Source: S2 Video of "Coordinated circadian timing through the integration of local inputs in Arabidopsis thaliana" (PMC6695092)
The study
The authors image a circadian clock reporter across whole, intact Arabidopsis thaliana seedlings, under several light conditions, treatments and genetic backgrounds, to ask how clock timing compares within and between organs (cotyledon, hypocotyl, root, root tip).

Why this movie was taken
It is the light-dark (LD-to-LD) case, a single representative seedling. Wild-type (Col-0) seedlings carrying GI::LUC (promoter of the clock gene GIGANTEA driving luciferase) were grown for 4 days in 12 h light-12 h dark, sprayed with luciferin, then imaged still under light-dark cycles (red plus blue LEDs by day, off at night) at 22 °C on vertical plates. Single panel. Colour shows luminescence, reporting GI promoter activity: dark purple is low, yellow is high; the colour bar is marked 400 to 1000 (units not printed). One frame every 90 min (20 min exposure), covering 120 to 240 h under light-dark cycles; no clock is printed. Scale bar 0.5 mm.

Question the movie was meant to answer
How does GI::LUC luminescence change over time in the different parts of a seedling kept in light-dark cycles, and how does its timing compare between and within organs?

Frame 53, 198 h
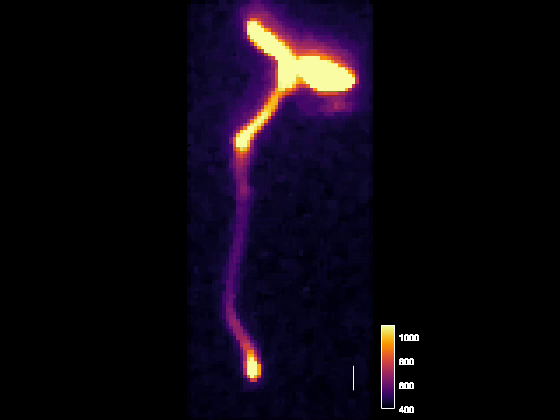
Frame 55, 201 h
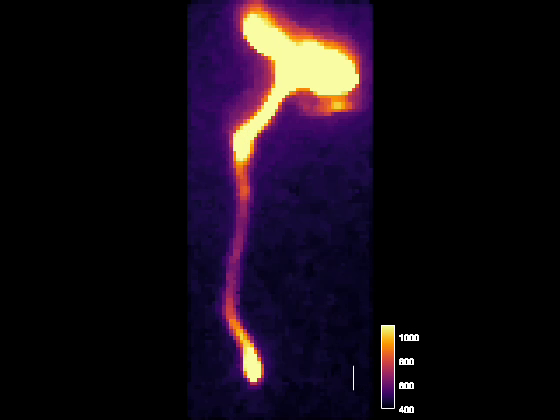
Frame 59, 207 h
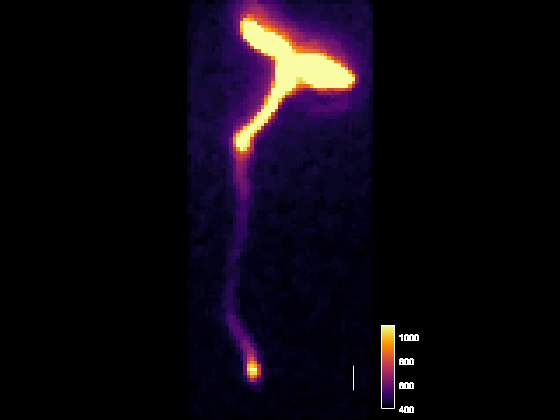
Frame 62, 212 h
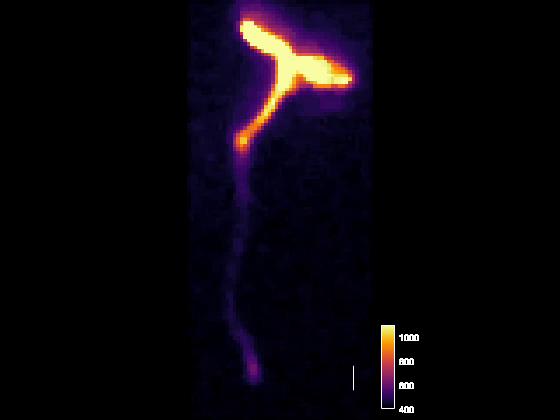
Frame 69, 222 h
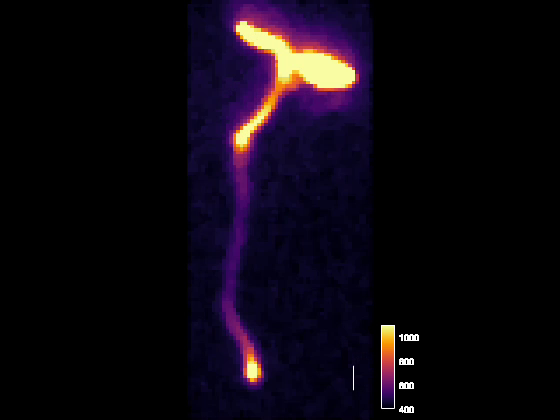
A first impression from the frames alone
The brightness order along the hypocotyl reverses within each day, forming a loop that amplitude alone cannot explain. Seen: at 222 h the base is off scale while the upper hypocotyl is near 850-900. At 237 h the upper part is at a similar or higher level but the base is only about 750. The previous cycle is similar: the base is brighter at 198 h, and the upper part is brighter at 208-212 h. Inference: if one region were only a scaled or offset copy of the other, a given upper level would always go with the same base level. It does not, so the two regions differ in phase or waveform. My earlier notes treated the fall order as level only; pairing rise with fall makes a real base lead, or a region-specific midday dip, more likely. Regional differences in luciferase loss or a light-driven component could also give a loop.

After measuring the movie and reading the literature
Upper hypocotyl dips at midday, base does not
In one seedling, on both mornings that could be read, the glow of a clock-gene reporter jumped along the whole stem after lights-on, then fell for a few hours in the upper stem while the base did not fall, so the brightness order flipped each day.

Untested first: no second light-dark seedling, unsaturated data or constitutive luciferase control was available, so the cause is open.

The seedling carries a reporter for the clock gene GIGANTEA (GI) in 12 h light, 12 h dark. The first reader saw the hypocotyl base outshine the upper hypocotyl in the morning but dim below it at night, and argued for a base that runs ahead or a regional midday dip.

The reversal is real in 2 of 2 readable cycles of this one plant. An upper level near 190 goes with a base at or above the ceiling (254) at 222 h, but 137 at 237 h. The previous day gives the same order change, partly clipped. Gain, movement and stray light do not explain it: base and root brighten while the upper part dims, the upper ridge shifts by half a pixel or less as the dip begins, and light summed across the stem falls too.

What opens the loop is specific. Night values of base against upper lie near one line, and the first 1.5 h of light stays on it. At 3 h the departure is +19 (SD 8); at 4.5-6 h it is +74 to at least +104. Both regions have their minimum at lights-on and gain similar amounts in 3 h on day 5. Then the upper part falls by about 50 steps while the base climbs, with the switch about halfway along. So the claim that amplitude alone cannot explain it holds; base lead is not supported as the main cause, and the regional dip is.

Against a clean split: dim flank pixels beside the base dip on day 2, flank dips on days 4-5 are similar beside both regions, and junction rows pause by 5-6 steps. Flanks mix in cotyledon glow, so a small base dip on earlier days cannot be excluded.

In constant light (S1) the base leads by about 3 h, matching the authors' upward wave. Only S1 and S5 were readable enough to look for a burst and dip; neither shows one repeatedly.

The biology is largely known. GI has separate dawn and dusk peaks in shoots but a dawn shoulder in roots (PMC5006879); GI::LUC shoots show a small post-dawn peak (PMC8559795). The source paper's organ averages contain a morning shoulder, while its phase plots smooth such events.

What is left as possibly new is position: in this seedling the change from one pattern to the other falls inside the hypocotyl. That the patterns are shoot-like and root-like clock outputs is inference.

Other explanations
1. Base phase lead, one of the reader's two options (about 12% as main cause; a small contribution is possible). For: the paper reports an upward hypocotyl wave in LL, S1 shows about 3 h, and the base falls below the ceiling about 1.5-3 h earlier at night, though level alone can do that. Against: shared trough at 216 h, early rise on the night line, flux maxima in the same frame (202.5 and 226.5 h), though those peaks are clipped. No free phase fit was possible because of clipping.
2. Light effect on luciferase chemistry (about 12%). It could give a burst and sag; the equal early rise in base and upper argues weakly against it. Untested.
3. Image artefact (under 5%). The ceiling hides rather than makes a dip. Base and root rise while the upper part falls; the upper ridge moves only 0.2-0.5 px (native pixel about 4 px) between 195 and 196.5 h and between 219 and 220.5 h; flux summed across it falls too (4627 to 3726); the daytime background step is about 5 steps.
4. Chloroplast delayed fluorescence (under 5%). Expected as a step in green tissue, not a burst shared by base and root.

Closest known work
Nearest: PMC5006879 (Bordage 2016; passages read): in LD, GI has discrete dawn and dusk peaks in shoots but a dawn shoulder and dusk peak in roots, with a model. Same: the two waveforms. Differs: whole mature shoots and roots; what is left as new is only where along a hypocotyl the pattern changes.
PMC8559795 (2021; passages read): GI::LUC shoots have a small peak shortly after dawn, attributed there to Bordage 2016 and to the GI mRNA burst in Locke 2005. No hypocotyl resolution.
PMC6695092 (source; opened): phase waves within the hypocotyl, no waveform difference described in the passages read.
PMC8935279 (2022 spatial model; passages read): acute dawn light input and varied light sensitivity; no such dip in the passages read.
PMC5988422 (2018; passages read): single-cell clocks in constant conditions.
Locke 2005 was not opened (known here through PMC8559795).

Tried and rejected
Fixed phase shift of the upper trace by 1.5 or 3 h: dip and common trough do not line up. Single scaled or offset copy: fails at ZT4.5-6. Flank pixels as a stand-in for off-scale days 1-3: small dips beside both upper and base, some of similar size, contaminated by cotyledon glow; inconclusive, and partly against a dip-free base. Dip detector on other movies: finds the main-movie dips at 198 and 222 h in the upper region and none by day in the base; elsewhere ordinary circadian troughs plus small noisy minima.

